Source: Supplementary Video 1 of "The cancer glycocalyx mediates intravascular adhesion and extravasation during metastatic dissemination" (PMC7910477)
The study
The authors grow perfusable human microvascular networks in microfluidic devices, from umbilical vein endothelial cells and lung fibroblasts in fibrin gel. They perfuse human tumor cells through them and test what the glycocalyx (the sugar-rich cell surface coat) on tumor cells and endothelium does in arrest, adhesion and exit from vessels.

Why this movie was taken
It is part of the basic description of the flow set-up used to measure arrest. MDA-MB-231 breast cancer cells (red, RFP) are carried through a network of endothelial cells (green, GFP) by a constant pressure difference of 400 Pa. No enzyme treatment is mentioned for this movie, so the network and cells are probably untreated. Single panel, described as real-time imaging; the flow experiments were filmed on a Nikon Eclipse Ti microscope with a 4x objective. The frame interval is not stated, and many frames in the file are repeats. Scale bar 150 µm according to the video description, but 100 µm according to the legend of a still from it.

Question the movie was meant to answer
How do tumor cells travel through the vessel network under steady flow, and how do they interact with the vessels?

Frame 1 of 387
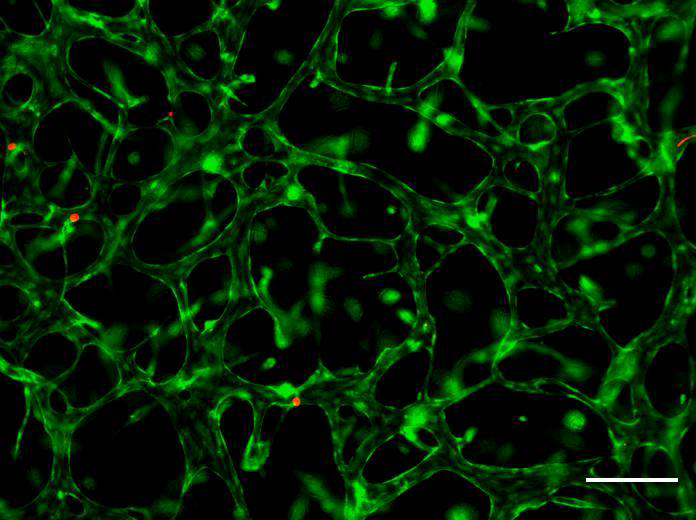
Endothelial cells have assembled into a branching, looping vessel network in fibrin, and a 400 Pa pressure difference now pushes medium and breast cancer cells through it. The GFP endothelium traces the vessels, brightest along side walls seen edge-on. The dark islands between them are gel, where the lung fibroblasts, unlabelled here, probably lie and support the vessels. Some blunt or blurred endothelial pieces look like dead-end sprouts or segments at other depths, so not every branch need carry flow.

In such a mesh, pressure drives faster flow through wide, well-connected paths and little through narrow or poorly connected ones. A tumor cell's fate therefore depends on its route, on whether the lumen is too tight to pass, and on whether its glycocalyx and adhesion molecules bind it to the wall. The movie tests which cells pass and which stop.

Both behaviours may already be present. At the right edge, RFP is drawn into a curved streak within a vessel, most likely a cell carried along during the exposure. Three compact, rounded RFP cells, one at a vessel margin beside a gel island, are probably arrested or slow, but one frame cannot separate trapping from adhesion. A smaller RFP spot at a thin branch could be a fragment.

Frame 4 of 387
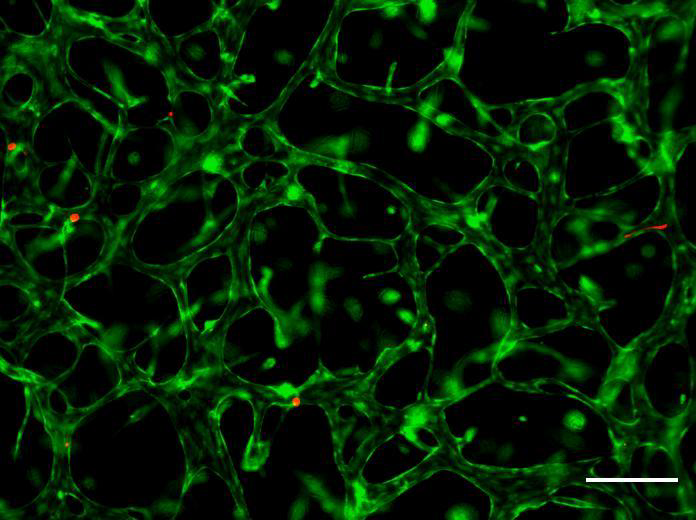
The flow carries a tumor cell from the right edge past a junction, along the adjoining vessel and around a sharp turn into a side branch. The successive RFP streaks lie along one connected endothelial path, so they are most likely the same cell, and they show that these segments are open and perfused. At the fork the cell enters the side branch rather than continuing along the main vessel, probably because local flow division and its position in the lumen steered it there. The streak thickens near the bend, which suggests the cell slowed while turning, though exposure blur hides its true shape.

The three rounded cells and the small RFP spot stay put meanwhile, which strengthens the case for arrest over slow drift. Whether tight lumens or adhesion hold them remains open. Another tiny RFP particle has appeared in a vessel at lower left and stays there, probably a fragment given its size.

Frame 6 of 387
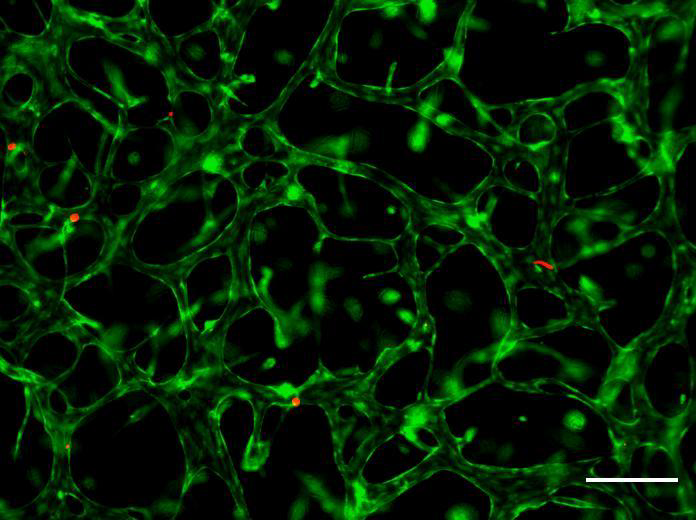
The tumor cell crosses the thin side branch without stopping and flows out into the wide vessel junction beyond, so this branch is an open link between two larger vessels. Its speed appears to follow the vessel geometry: within the branch, RFP is smeared into a long, faint line, then shrinks to a short, thick, bright streak in the junction. If the exposure is constant, the cell moved about three times faster in the branch; its total RFP signal is similar in both marks, which supports one cell seen at two speeds. Flow through a narrow lumen must be faster to carry the same volume, and it slows where the cross-section opens out, although flow from the other joining vessels also sets the speed there.

The slower cell is therefore probably just decelerating with the fluid, and its curved streak shows that it is still moving. Slower flow and lower wall shear could give adhesion molecules more time to bind, but no arrest is visible here. The three rounded cells elsewhere in the network remain in place under the same applied pressure.

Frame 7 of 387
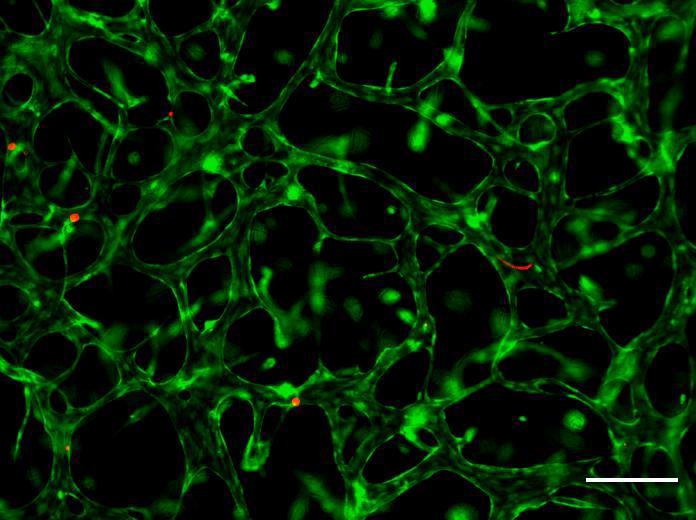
The tumor cell leaves the wide junction without stopping and speeds up as it enters the vessel leading toward the next hub up and to the left. This supports the earlier reading that it had only slowed with the fluid. The new RFP streak starts almost where the last one ended, is about half as long again, and goes from thick and bright to thin and faint along its length. At constant exposure, that taper means acceleration, probably as fluid funnels into the vessel, rather than the cell being squeezed.

Its path arches past a small GFP-bright spot, dips, then rises. It probably follows curved streamlines, perhaps pushed aside by inflow from the vessel joining above, though a bulge in the wall could also deflect it. At the next fork it heads up that vessel rather than down the one beside the small gel island. I see no pause that would suggest lasting adhesion. The rounded cells stay arrested.

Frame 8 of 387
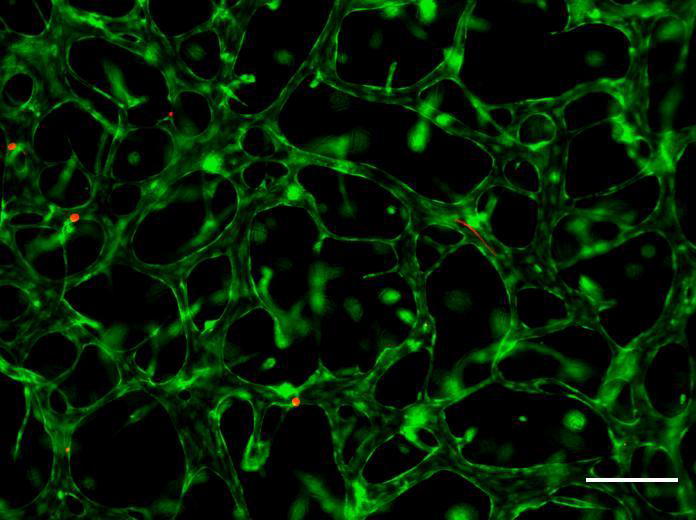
The tumor cell keeps accelerating up the connecting vessel and reaches the next hub, where its path starts to curve toward the long vessel running on to the left. Its RFP streak begins almost where the last one ended but is roughly one and a half times as long, about six widths of an arrested cell, and it is thin and faint throughout. This supports the earlier reading that fluid gathers speed as the junction funnels into this vessel. The thinness probably reflects signal spread over a longer path at constant exposure, so it is not evidence that the cell is squeezed.

The streak stays smooth and appears to run between the side walls, passing the GFP-bright endothelial mass at the hub with no visible slowing. That mass therefore does not block this route, and any wall contact was too brief or weak to hold the cell. The rounded cells remain arrested.

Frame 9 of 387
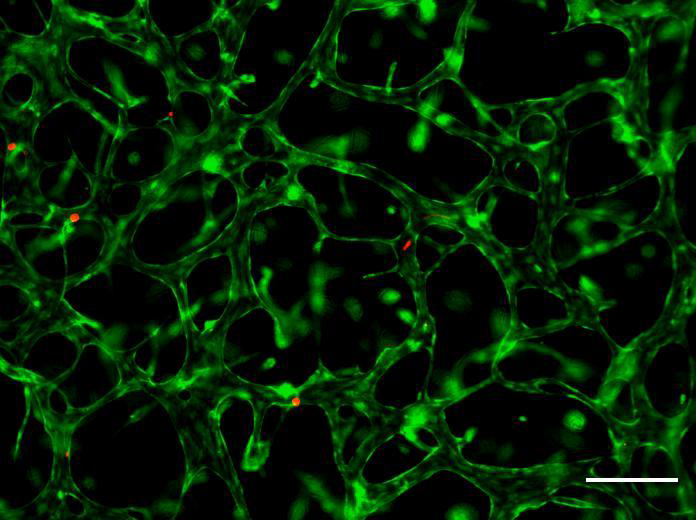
The tumor cell has probably left the main route at the hub, turned into the vessel that descends between the gel islands, and slowed sharply. A faint RFP streak picks up close to where the last one ended, and a short, thick, bright RFP mark now lies just inside that descending vessel. I cannot trace a continuous path between them, so a second cell arriving by another route is possible. If they are one cell, my earlier expectation that it would continue along the long vessel to the left was wrong.

The mark is little longer than an arrested cell is wide, so this cell moved very little while it was imaged. Flow is probably slower in this branch because it takes only part of the hub's flow, though brief wall contact could also brake the cell. One frame cannot show arrest.

The tiny lower-left particle shifts slightly along its vessel, so it may be only loosely held, while the three rounded cells stay put.

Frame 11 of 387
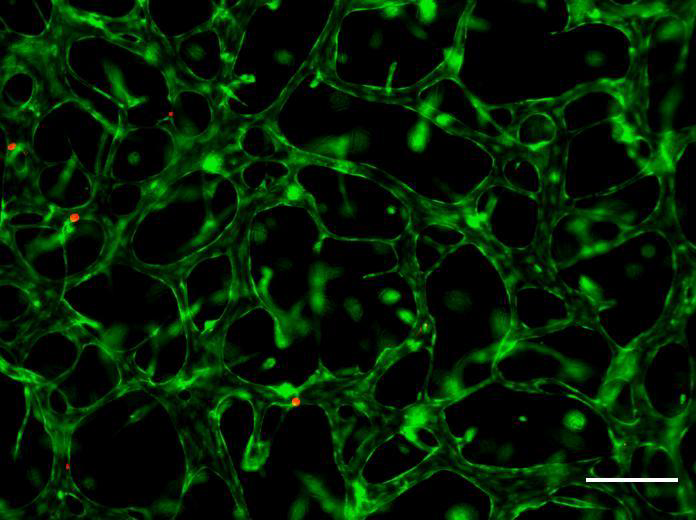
The tumor cell that slowed below the hub was not captured: it hesitates near the top of the descending vessel, then flow carries it on. First its RFP forms a compact spot about as wide as an arrested cell, with a thin tail pointing downstream. At constant exposure, that shape fits a cell that lingered and then left quickly. By the current frame the spot is gone, and only a faint RFP trace remains much farther down, beside the GFP-bright endothelial spot at the next fork. It is probably the same cell, possibly heading into the wide vessel to the lower left.

The hesitation could be a short-lived wall contact broken by drag, or slow fluid in the wide vessel top, with faster flow as the lumen narrows below. The movie cannot separate these.

The lower-left particle keeps moving down its vessel, so slow drift or rolling now fits better than being held. The three rounded cells remain arrested.

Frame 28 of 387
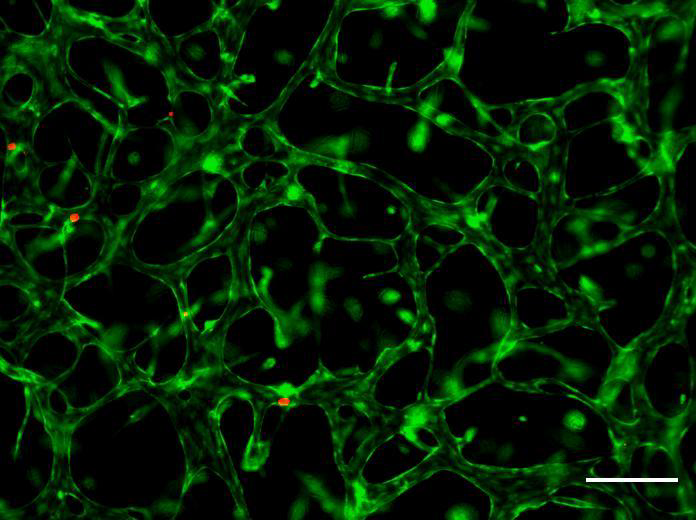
One of the three cells I called arrested is not firmly held: the rounded tumor cell beside the GFP-bright endothelial mass in the lower vessel stays still until about frame 15, then creeps slightly more than one cell width along the vessel. My earlier description of all three as staying arrested was therefore too strong. Its RFP outline has changed from round to elongated along the vessel, so drag is probably stretching it while it slides or rolls, although motion during the exposure could also lengthen it. It covers only about a tenth of its width per frame, far less than the freely carried cell, which suggests it is being braked. Wall bonds that keep breaking and re-forming, a tight lumen or locally slow flow could each do this.

The fast-moving cell is no longer identifiable beyond the fork. As it passed, a tiny RFP speck that had sat on the GFP-bright endothelial spot there since the start came loose, crept about one and a half cell widths along the vessel and was gone by this frame. The passing cell may have dislodged it, though the match in timing is the only evidence.

The other two rounded cells and the small spot at the thin branch have not moved. The lower-left particle drifted on down its vessel and left view, while a new fragment-sized particle has entered a narrow vertical vessel.

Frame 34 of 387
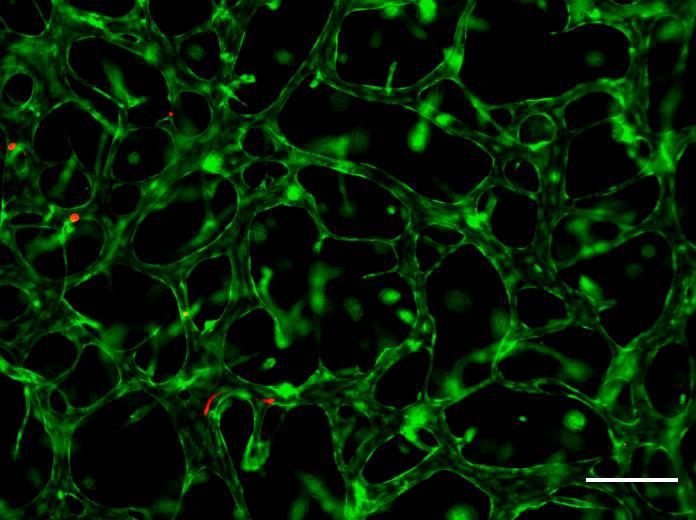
The slowly moving tumor cell breaks free of whatever was braking it, and the flow carries it away. It first creeps about one more cell width along the lower vessel and rounds up again, so the earlier elongation was reversible stretch or motion blur rather than lasting spreading. Then its RFP becomes a small wedge tapering downstream, while a curved streak appears around the next bend, entering the wide descending vessel. These are most likely one cell recorded before and after an abrupt release within a single exposure, with a fast stretch too faint to see between them, though a second cell cannot be excluded.

The streak thickens toward its downstream end, suggesting the cell slows as the lumen widens. Creep followed by sudden escape fits the last wall bonds failing under drag, but also a deformable cell slipping past a tight spot. Either way, this arrest was temporary.

The other two rounded cells and both small RFP spots hold their positions, including the fragment in the narrow vertical vessel, which now appears lodged.

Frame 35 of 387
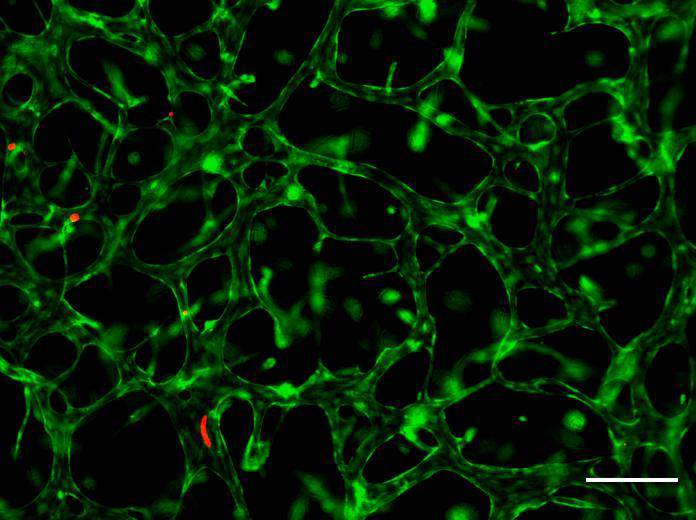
The released tumor cell is now travelling freely down the wide descending vessel, at a slower and steadier pace than during its escape. Its RFP streak starts almost exactly where the last one ended, and the wedge-shaped signal at the upstream braking site has vanished. Both support the earlier reading of one cell caught before and after a sudden release, rather than two cells.

The streak is about three to four arrested-cell widths long, evenly thick and bright. At constant exposure, that means nearly uniform speed, as expected once the cell has joined the slower flow of a wider lumen. Its gentle curve follows the vessel's inner side wall and points toward the right-hand branch at the fork below. The cell probably stays on the streamlines it entered at the bend, with no visible re-capture despite the nearby wall.

The two remaining rounded cells and both small RFP spots have not clearly moved.

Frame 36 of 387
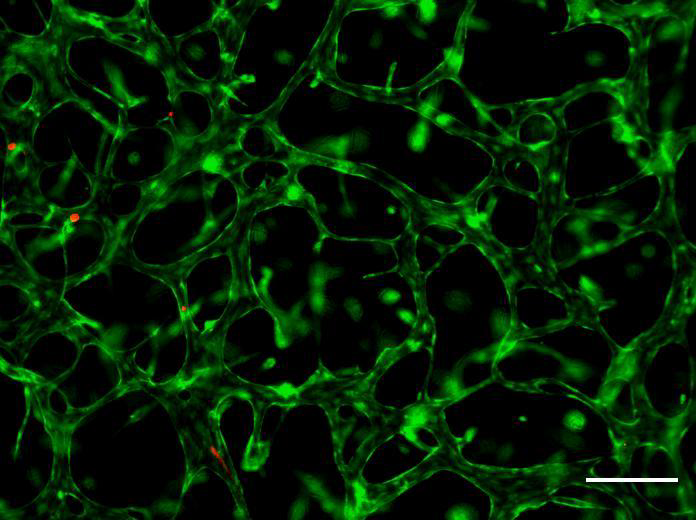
At the fork, the flow carries the released tumor cell into the right-hand branch, as its earlier path suggested, and the cell speeds up as it enters. Its RFP streak begins where the last one ended and goes from thick and bright to thin and faint downstream. At constant exposure, that taper means acceleration, probably because the wide vessel's flow funnels into a narrower lumen. The visible streak is about as long as the last, but its faint end may hide further travel. The cell was already near this side of the vessel, so it probably followed streamlines feeding this branch. No pause at the fork suggests wall capture.

The fragment in the narrow vertical vessel has shifted by roughly its own width toward the junction above, so my earlier description of it as lodged was probably too strong. Slow local flow, wall contact or a small rocking motion could explain this. The two rounded cells and the spot at the thin branch remain in place.

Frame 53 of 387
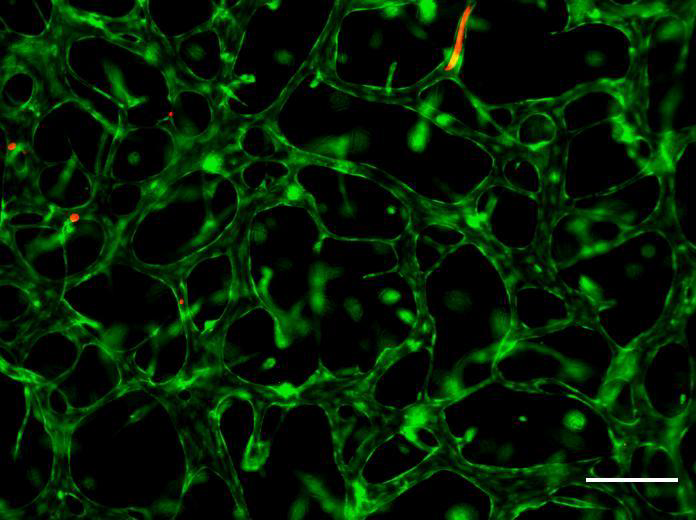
The flow clears the released tumor cell from this part of the network and brings in something larger or brighter. The first cell's RFP is gone from its branch, with no compact spot along the visible route, so it most likely left the field without re-arresting in view. The newcomer enters from the upper edge: its RFP first shows as a compact mark at the edge, and one frame later as a long streak filling much of the vessel down to the junction at a GFP-bright endothelial spot.

The streak is about nine arrested-cell widths long, yet unlike earlier fast streaks it stays thick and bright. It is nearly twice as wide as the first cell's streaks and carries about five times their total RFP signal, though only two to three times that of the cell just released. Slow transit cannot explain this at constant exposure. Several cells travelling as a clump, or one unusually large or bright cell, would; the streak does not separate them.

The fragment in the narrow vertical vessel advances again toward the junction above. Continued one-way creep makes my rocking explanation less likely and favours slow flow or repeated wall contact. The two rounded cells and the spot at the thin branch remain held.

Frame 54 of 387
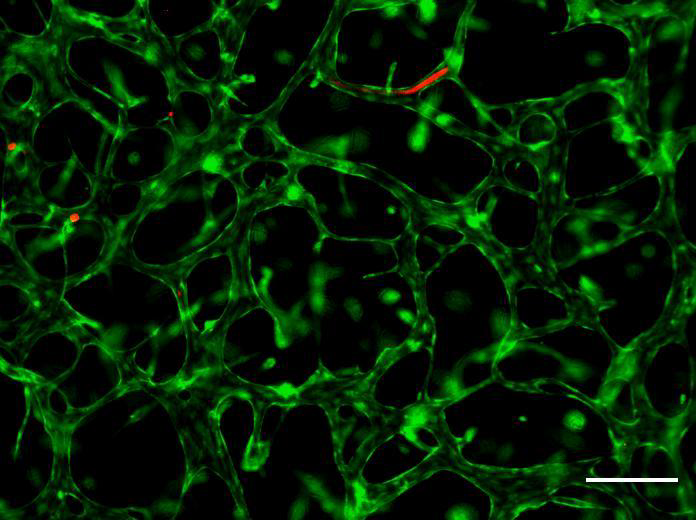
The flow carries the new tumor cell through the junction and into the left-hand vessel, where it speeds up sharply. Its RFP streak begins where the last one ended, which supports entry from the upper edge. It passes the thinner right-hand branch, probably because the left path takes more of the local flow.

The streak stays thick and bright for about five arrested-cell widths, then abruptly becomes thin and faint close to where another vessel joins from the lower right. At constant exposure, that change means acceleration. Inflow from the joining vessel, adding volume to a similarly wide lumen, would explain it, though that inflow is not visible. A narrower lumen remains possible. The single continuous trace shows no sign of several cells separating, but cannot exclude them. No pause suggests wall capture.

The fragment in the narrow vertical vessel creeps further the same way, while the two rounded cells and the spot at the thin branch stay held.

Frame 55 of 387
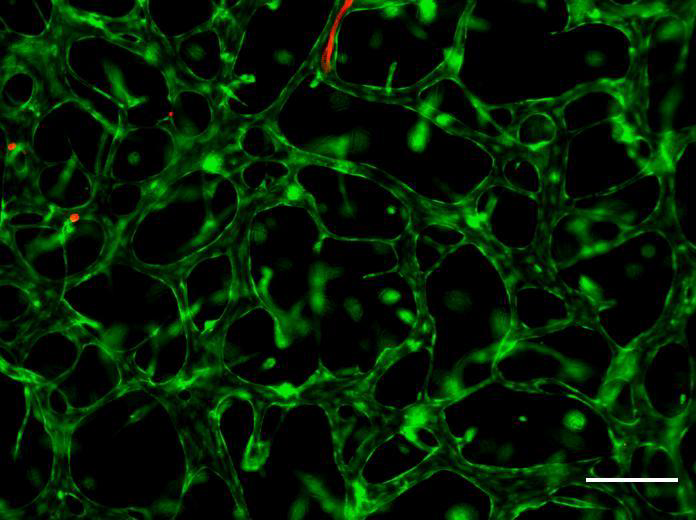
The flow carries the new tumor cell around the left-hand junction and back toward the upper edge, where it is probably leaving the field. Its RFP streak begins close to where the last one faded and follows the vessel climbing from the junction, not the one descending to the lower left. The cell thus makes a U-shaped passage, which shows that local pressure differences between junctions set its route, and these need not match the overall direction of the applied pressure.

The streak is dim near the junction, then thick and bright for several arrested-cell widths. At constant exposure, the cell probably slowed after its fast stretch, perhaps in a wider lumen, with no sign of capture.

The fragment has vanished from the narrow vertical vessel. It was probably swept out, so its hold was temporary, although loss of focus is possible. The two rounded cells and the spot at the thin branch remain held.

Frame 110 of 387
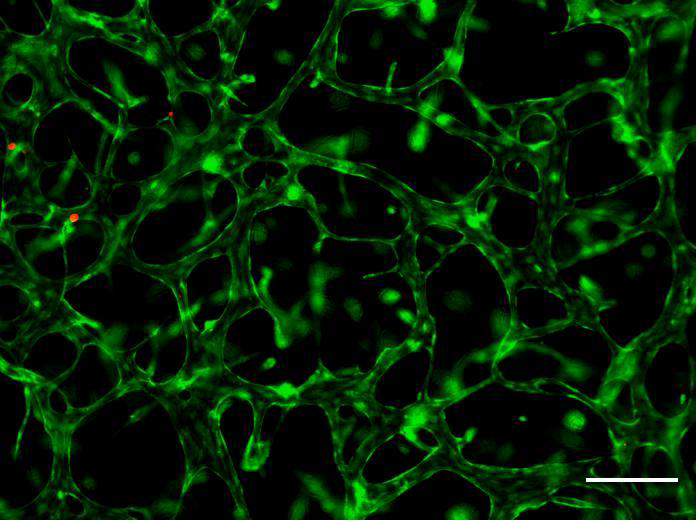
The flow has cleared the U-turning tumor cell, or clump, from view. Its RFP is gone from the vessel climbing to the upper edge one frame after the last streak, and no compact spot remains along its route, which supports the earlier reading that it left without being captured.

From frame 81 a dimmer RFP object lingers for three frames in the wide vessel beside the large lower-left gel island, moving less than one cell width per frame. It then swings along the island's margin, speeds off toward the junction above the island and is gone by frame 87. It is about as wide as an arrested cell, so a small or out-of-focus cell fits better than a fragment. The cell released earlier ran down this same wide vessel, whereas this one turns away from that route, so flow probably divides here. A slow zone at the division could explain the pause, as could brief wall contact. A short, dim streak beside a GFP-bright spot near the end of the interval is another transient passage.

A very faint RFP speck reappears in the narrow vertical vessel and creeps slowly toward the junction above. It could be new debris or the earlier fragment out of focus, so my claim that the fragment was swept out is less secure.

The two rounded cells and the spot at the thin branch hold position without visible spreading. Their long hold under constant pressure favours stable arrest, but still cannot separate a tight lumen, wall bonds or locally stagnant flow.

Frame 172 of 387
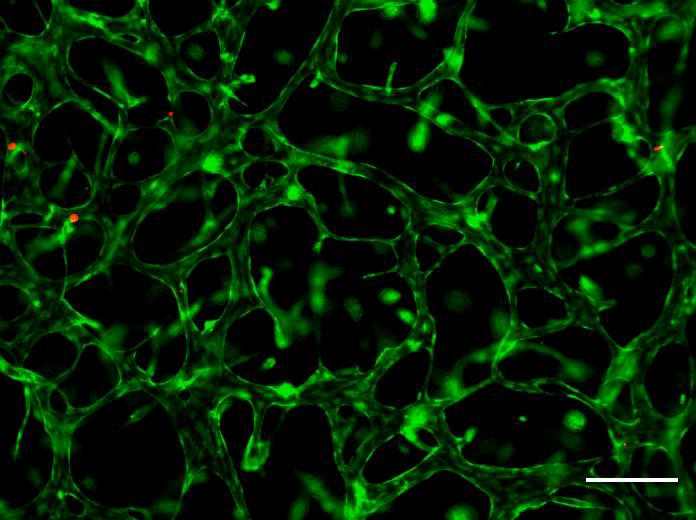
The flow brings a tumor cell in from the right edge and slows it sharply at the GFP-bright endothelial hub. One frame earlier its RFP is a faint streak along the vessel entering the hub; now it is a short, slightly tapered mark beside the small gel gap, about one arrested-cell width long but narrower. The streak is continuous with the mark, so the cell is probably moving inward, and at constant exposure the change from long and faint to short and bright means strong braking. Flow dividing at the hub, wall contact or a snag could each cause it, and one frame cannot show arrest. Its overlap with GFP does not show adhesion, because the two may lie at different depths.

Earlier in the interval, at frame 161, another cell came in from the upper edge through the vessel that fed the U-turn. Its RFP streak ended at the same junction, and a faint trace one frame later lies at the start of the left-hand vessel. It is as thin and dim as ordinary single-cell streaks, so the earlier bright streak was not a property of this vessel or its flow.

The faint speck in the narrow vertical vessel is slightly nearer the junction above, which fits the slow creep seen there before, though whether it is the earlier fragment remains unknown. The two rounded cells and the spot at the thin branch stay in place without visible spreading, which extends their arrest.

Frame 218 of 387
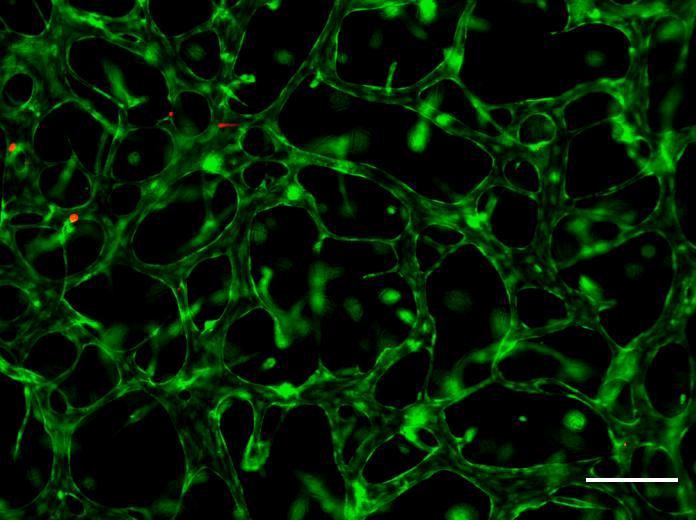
The tumor cell at the hub near the right edge is not captured but crawls on for some fourteen frames before flow takes it. It moves past the GFP-bright endothelial mass toward the next junction by roughly half a cell width per frame, staying compact. At frames 187–188 the RFP spot is gone and streaks lie far along the vessels to the left, probably the same cell after release. Slow, near-wall flow or repeated wall contact could explain the crawl.

Another RFP object now travels through the broad vessel just left of the small round gel island at the upper left. Faint streaks at frames 214 and 215 mark the same route from the right-hand vessels, so it is probably moving left, and its thick left end then means slowing as the lumen broadens. The streak is about three arrested-cell widths long but narrower than those cells, so it may be a small or out-of-focus cell, or a fragment. It is probably a later arrival than the hub cell, because a dim streak had already passed this same place at frame 191.

The arrested cell nearest the left edge stays in place but has pivoted by some 40 degrees since about frame 207, swinging one end down its vessel. A faint speck beside it began drifting at about the same time, so local flow may have changed. The other rounded cell and the thin-branch spot are unchanged, and the speck in the narrow vertical vessel has barely moved.

